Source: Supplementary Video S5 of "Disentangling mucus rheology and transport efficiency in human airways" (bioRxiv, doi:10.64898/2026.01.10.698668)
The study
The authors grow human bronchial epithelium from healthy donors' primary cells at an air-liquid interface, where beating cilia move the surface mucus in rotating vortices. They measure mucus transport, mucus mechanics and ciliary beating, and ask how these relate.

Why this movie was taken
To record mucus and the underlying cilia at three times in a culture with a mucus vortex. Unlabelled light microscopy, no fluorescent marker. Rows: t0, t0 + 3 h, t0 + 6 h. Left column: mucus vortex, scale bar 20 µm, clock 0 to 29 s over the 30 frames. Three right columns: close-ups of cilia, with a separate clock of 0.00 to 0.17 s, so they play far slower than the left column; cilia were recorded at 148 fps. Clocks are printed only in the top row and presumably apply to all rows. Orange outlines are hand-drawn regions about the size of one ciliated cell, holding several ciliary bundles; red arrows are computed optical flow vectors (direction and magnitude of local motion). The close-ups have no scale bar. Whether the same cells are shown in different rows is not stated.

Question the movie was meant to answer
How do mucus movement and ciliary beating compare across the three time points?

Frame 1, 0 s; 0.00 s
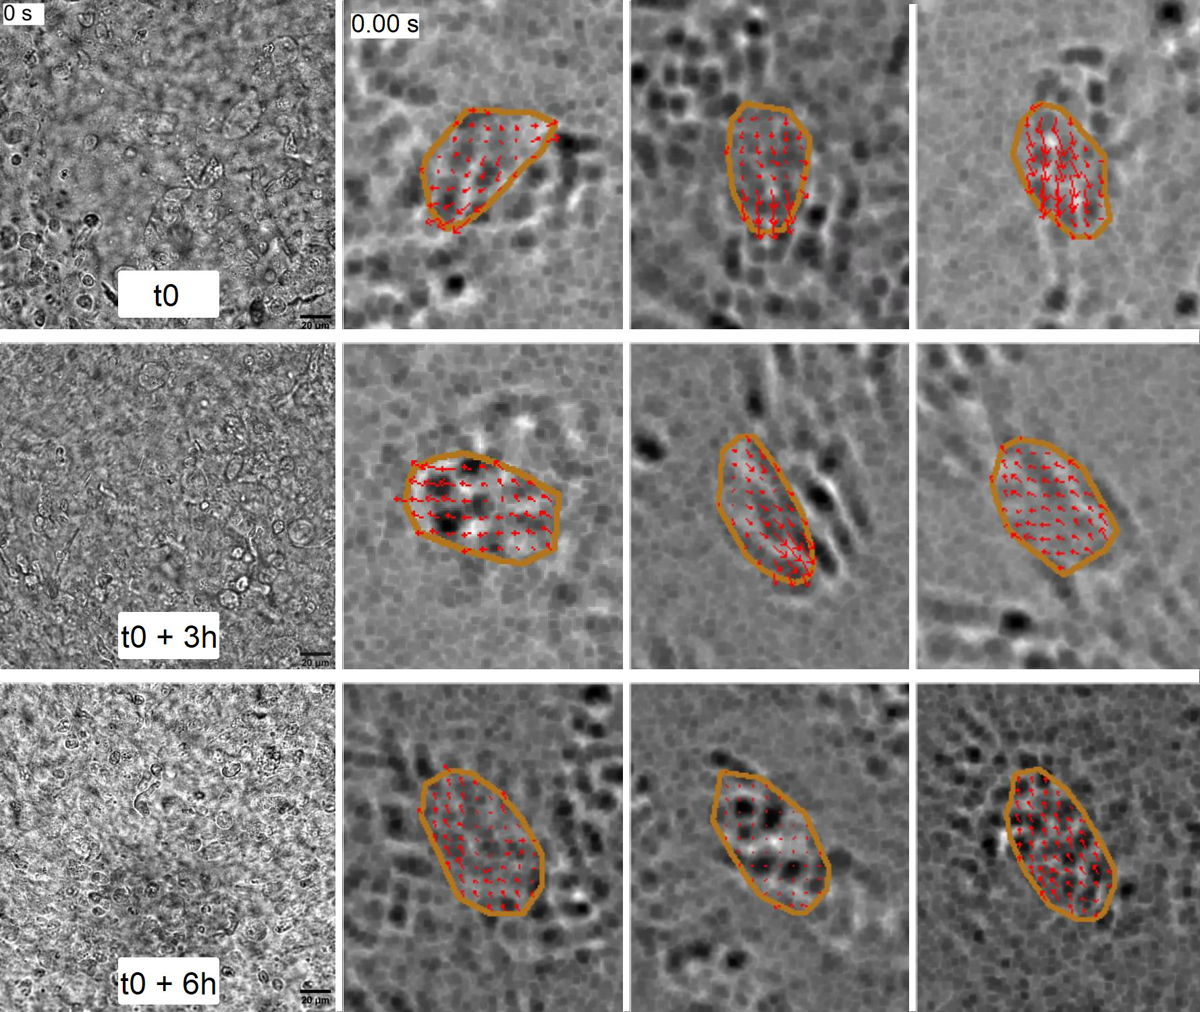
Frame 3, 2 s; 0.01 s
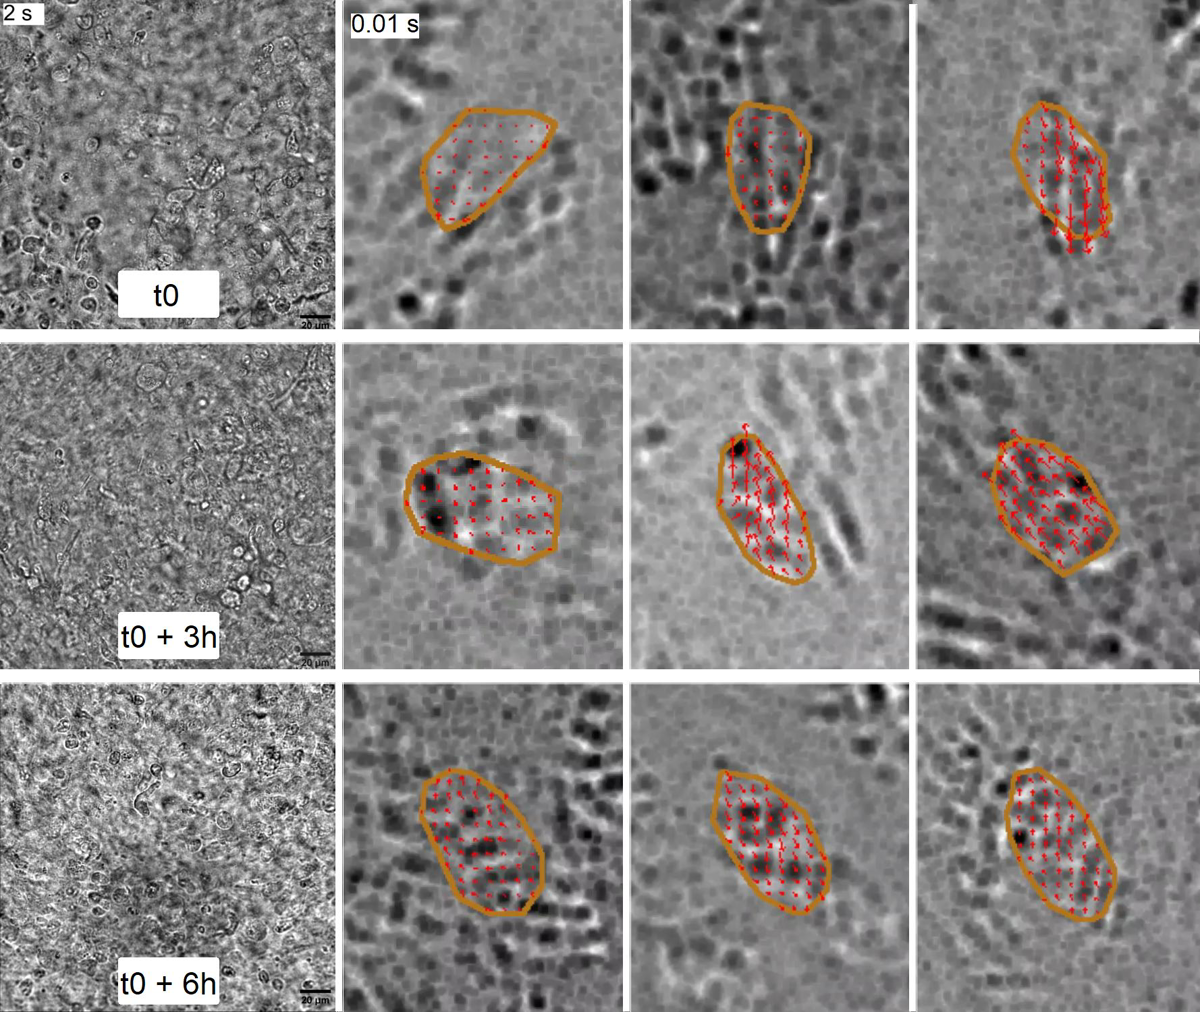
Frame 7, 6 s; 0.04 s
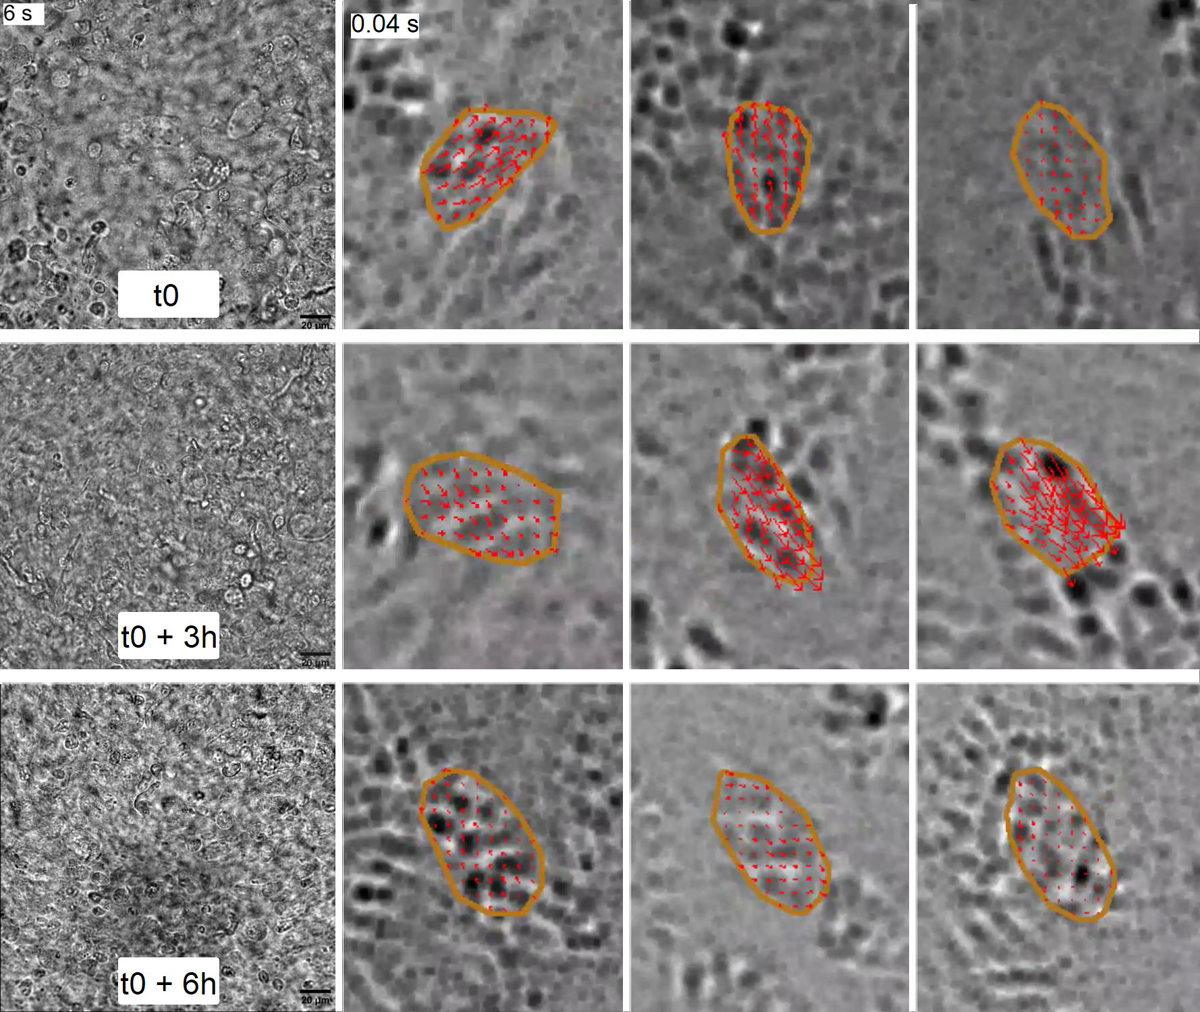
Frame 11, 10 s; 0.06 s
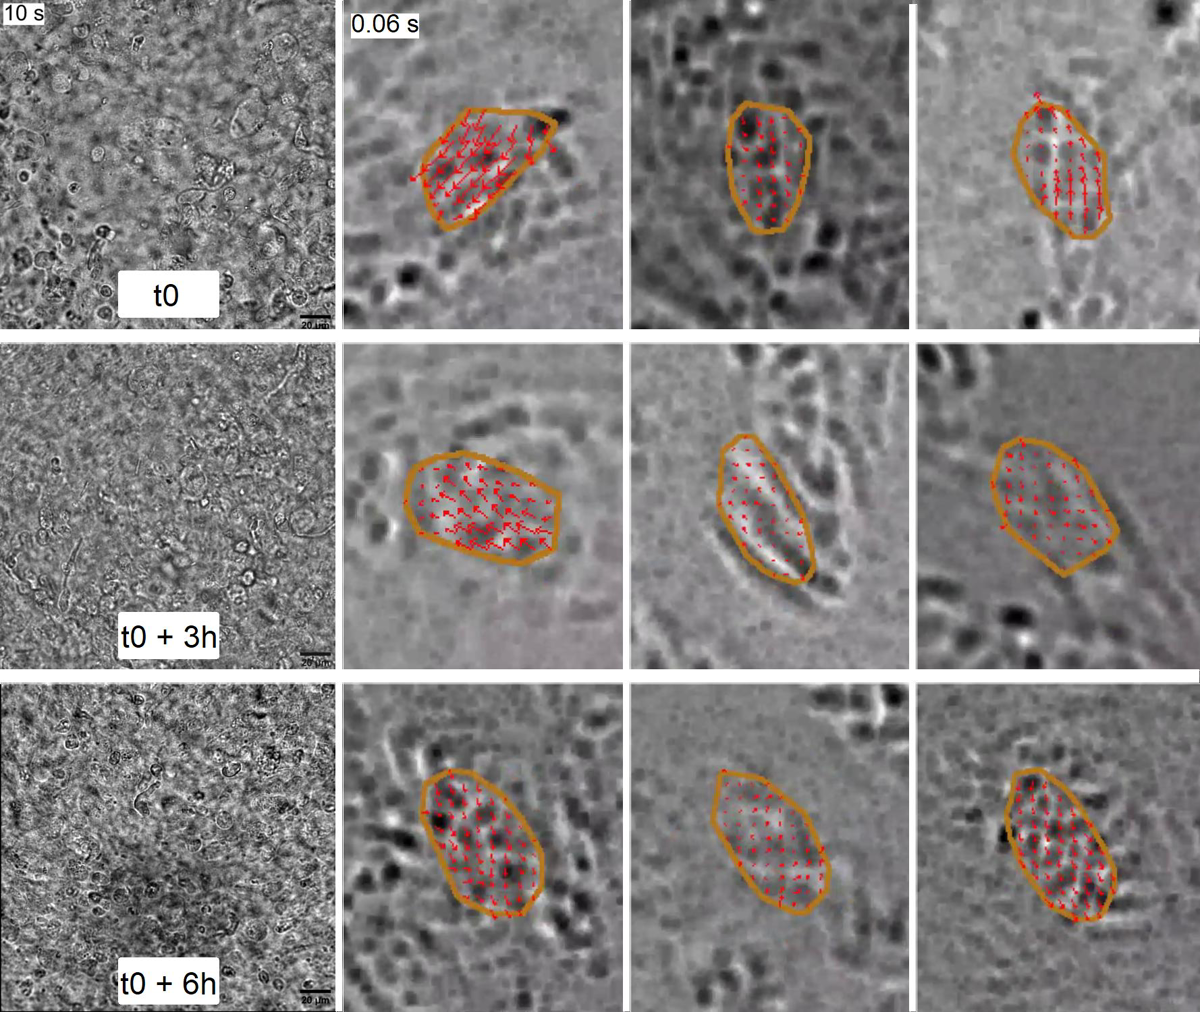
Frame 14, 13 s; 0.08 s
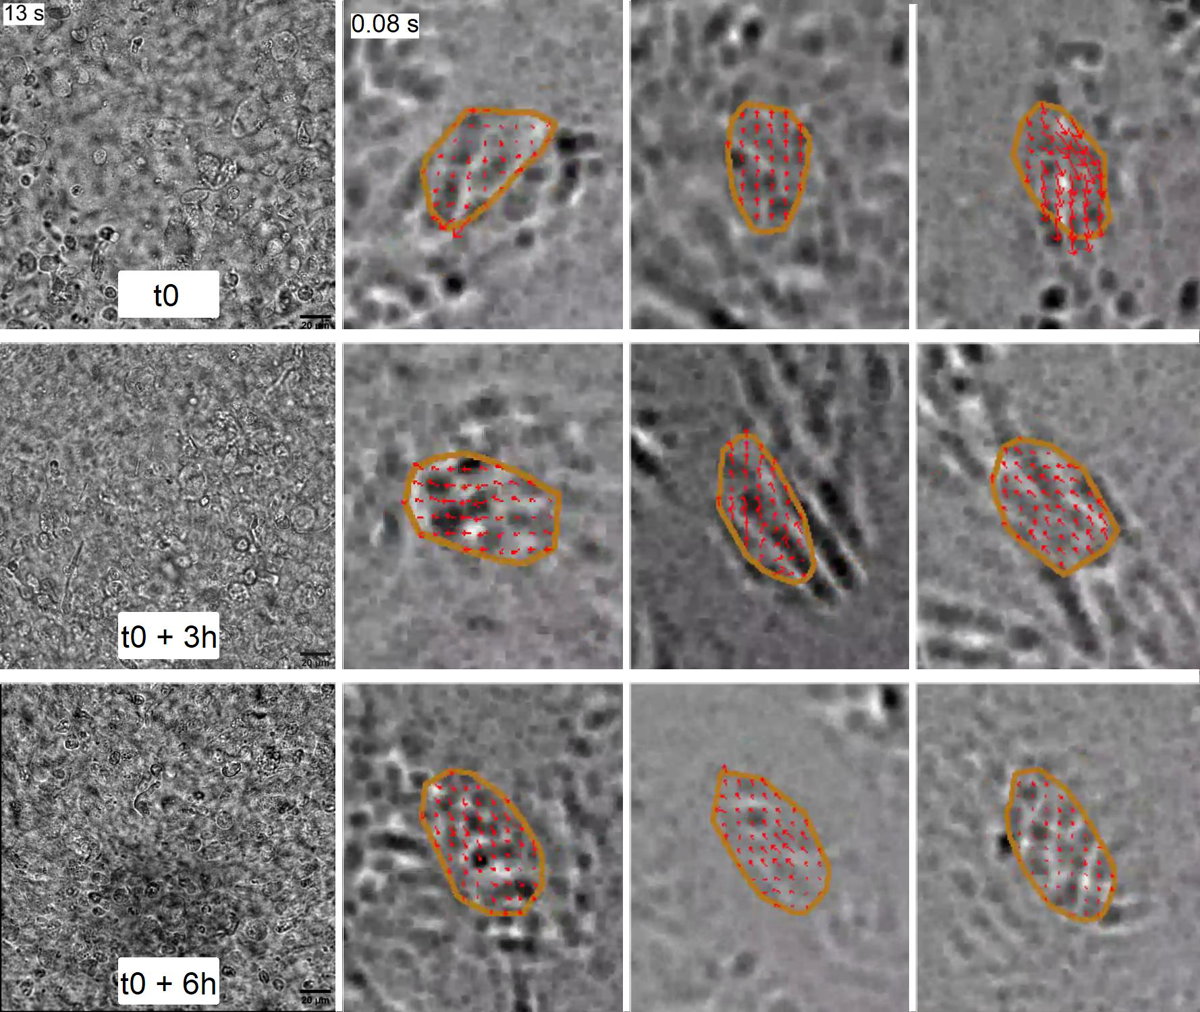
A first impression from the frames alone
Mucus is nearly arrested at 6 h while the cilia beneath keep beating. Frames: the 6 h bodies shift only about 0.2 µm in 29 s, yet all three 6 h cells still reverse stroke repeatedly. The 6 h cycle is roughly a third slower and peak flow is about half, while mucus speed falls more than 50-fold. Inference: transport is lost far out of proportion to beat frequency. This suggests a threshold in the gel or in tip-gel coupling (stiffening past a yield point, adhesion to the epithelium, poor tip engagement). The slower beat could be a consequence of mucus load rather than the cause of arrest.

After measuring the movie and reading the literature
Mucus nearly stops while cilia keep beating
In one culture, the mucus in view six hours later turns about a hundred times more slowly than at the start while all three cells shown still beat, only about a third slower; the source paper already plots this and attributes it to drying of the thin layer between cilia and mucus.

Missing tests first. Nothing in this movie tests cause: there is no interface measurement, no rehydration, and no proof that the three cells lie under the filmed mucus or are the same cells over time. The finding is one culture, one mucus field per time point and three cells per time point.

Within that limit the observation holds. Mucus turns about a centre inside the field at t0 and 3 h. At 6 h, in 1 of 1 field, it moves only about 0.25 um in 29 s, about 0.008 um/s against 0.72 um/s at t0. The tracker recovered a synthetic translation and measured rotation in Video S2. Brightness fades at 6 h, but debris stays sharp and in place.

All 3 of 3 cells at 6 h still beat. Periods lengthen from 12-13 frames to 18-21, a frequency fall of about one third, and movement around the outlined cells is about half. The clip covers only one to two beats, two of the three 6 h ring peaks are weak, the first cilia column at t0 and 6 h contains repeated frames, and the 3 h cells do not move less than the t0 cells.

The 6 h field also shows a small steady rotation of 2 to 2.8 mrad in the original direction, about 1% of the t0 rate. Shear terms and an opposite-sign centre show the fit is not perfect, and no fixed landmark excludes sample rotation. I treat this as possible, not shown.

The first reader's statement that transport falls far more than beat frequency is right: in the paper's figures frequency times amplitude falls to about 0.27, while rotation here falls to about 0.01. That load slows the beat is also the authors' view. Bulk stiffening or yield is less supported: PDMS is carried, storage modulus shows no detectable relation to flow, and PBS restores rotation within seconds. Sticking at the rim remains open.

The paper already contains the finding. Fig. 5F-I plots rotation, frequency, tip speed and amplitude at the same times over about 60 areas, and the text infers a critical interface viscosity. Independent work on thickened liquid and viscous load agrees.

One caution: the t0 and 3 h panels turn equally per frame, about 0.009 rad by two methods, although Fig. 5F shows a halving. Clocks are printed only in the top row, so row-to-row speeds beyond the large drop at 6 h should not be trusted. The score is low.

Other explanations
1. Bulk gel stiffening or a yield threshold (about 12%): argued against by PDMS, microrheology and fast PBS rescue; creep at 6 h would also speak against a hard yield point. 2. Adhesion or tethering, or drag at the vortex rim (about 12%): would give a disproportionate loss; complete sticking in view is unlikely if the creep is real, but the rim outside the field is untested. 3. Ciliary decline first (cooling, energy, culture health) with mucus slowing as a consequence (about 8%): the fall in frequency times amplitude to about 0.27 is too small by simple proportion, and PBS rescue argues against it, but cilia were not measured during rescue. 4. Sampling (about 3%): the 6 h mucus field being a vortex centre. Argued against because t0 and 3 h fields also contain the centre and angular velocity does not depend on radius. That the three cells lie under this mucus field is not shown.

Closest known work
Nearest: the source preprint 10.64898/2026.01.10.698668 (opened), same movie, finding and mechanism; only the possible 1% creep and the panel-rate mismatch are left over. Nearest independent paper: PMC5794982 (passages opened): IL-13 thickens airway surface liquid in human cultures and cuts rotational transport; motile-cilia area recovers on rinsing; differs in being cytokine-driven, with beat frequency measured after rinsing. PMC5153504 (passages opened): dextran load lowers beat frequency 9-19% with beating maintained; no mucus transport. PMC8151306 (passages opened): review, dehydration collapses the periciliary layer and mucus adheres. PMC5799192 (passages opened): human bronchial cultures with mucus swirls; no arrest time course in the passages returned. Button 2012 (PMC3633213) not available.

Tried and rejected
Tracking without removing static background underestimated t0 and 3 h motion and gave near-zero motion at long lags; replaced by median-subtracted tracking, checked by rigid-rotation correlation. That check gave 0.0076-0.0096 rad/frame at t0, with weak correlations at long lags. Median subtraction cannot be used at 6 h, so the 6 h rate may be low by the 25-40% bias seen without it at lag 1 in the upper rows. Matching static backgrounds between rows failed (0.09-0.13), so a shared field is unproven. The crude S4 beat spectra are not used. Arrow pixels were not converted to tip speed because magnification and arrow scale are unknown. Not run: synthetic small rotation, fixed-landmark test, following the same cells (not possible from this file).

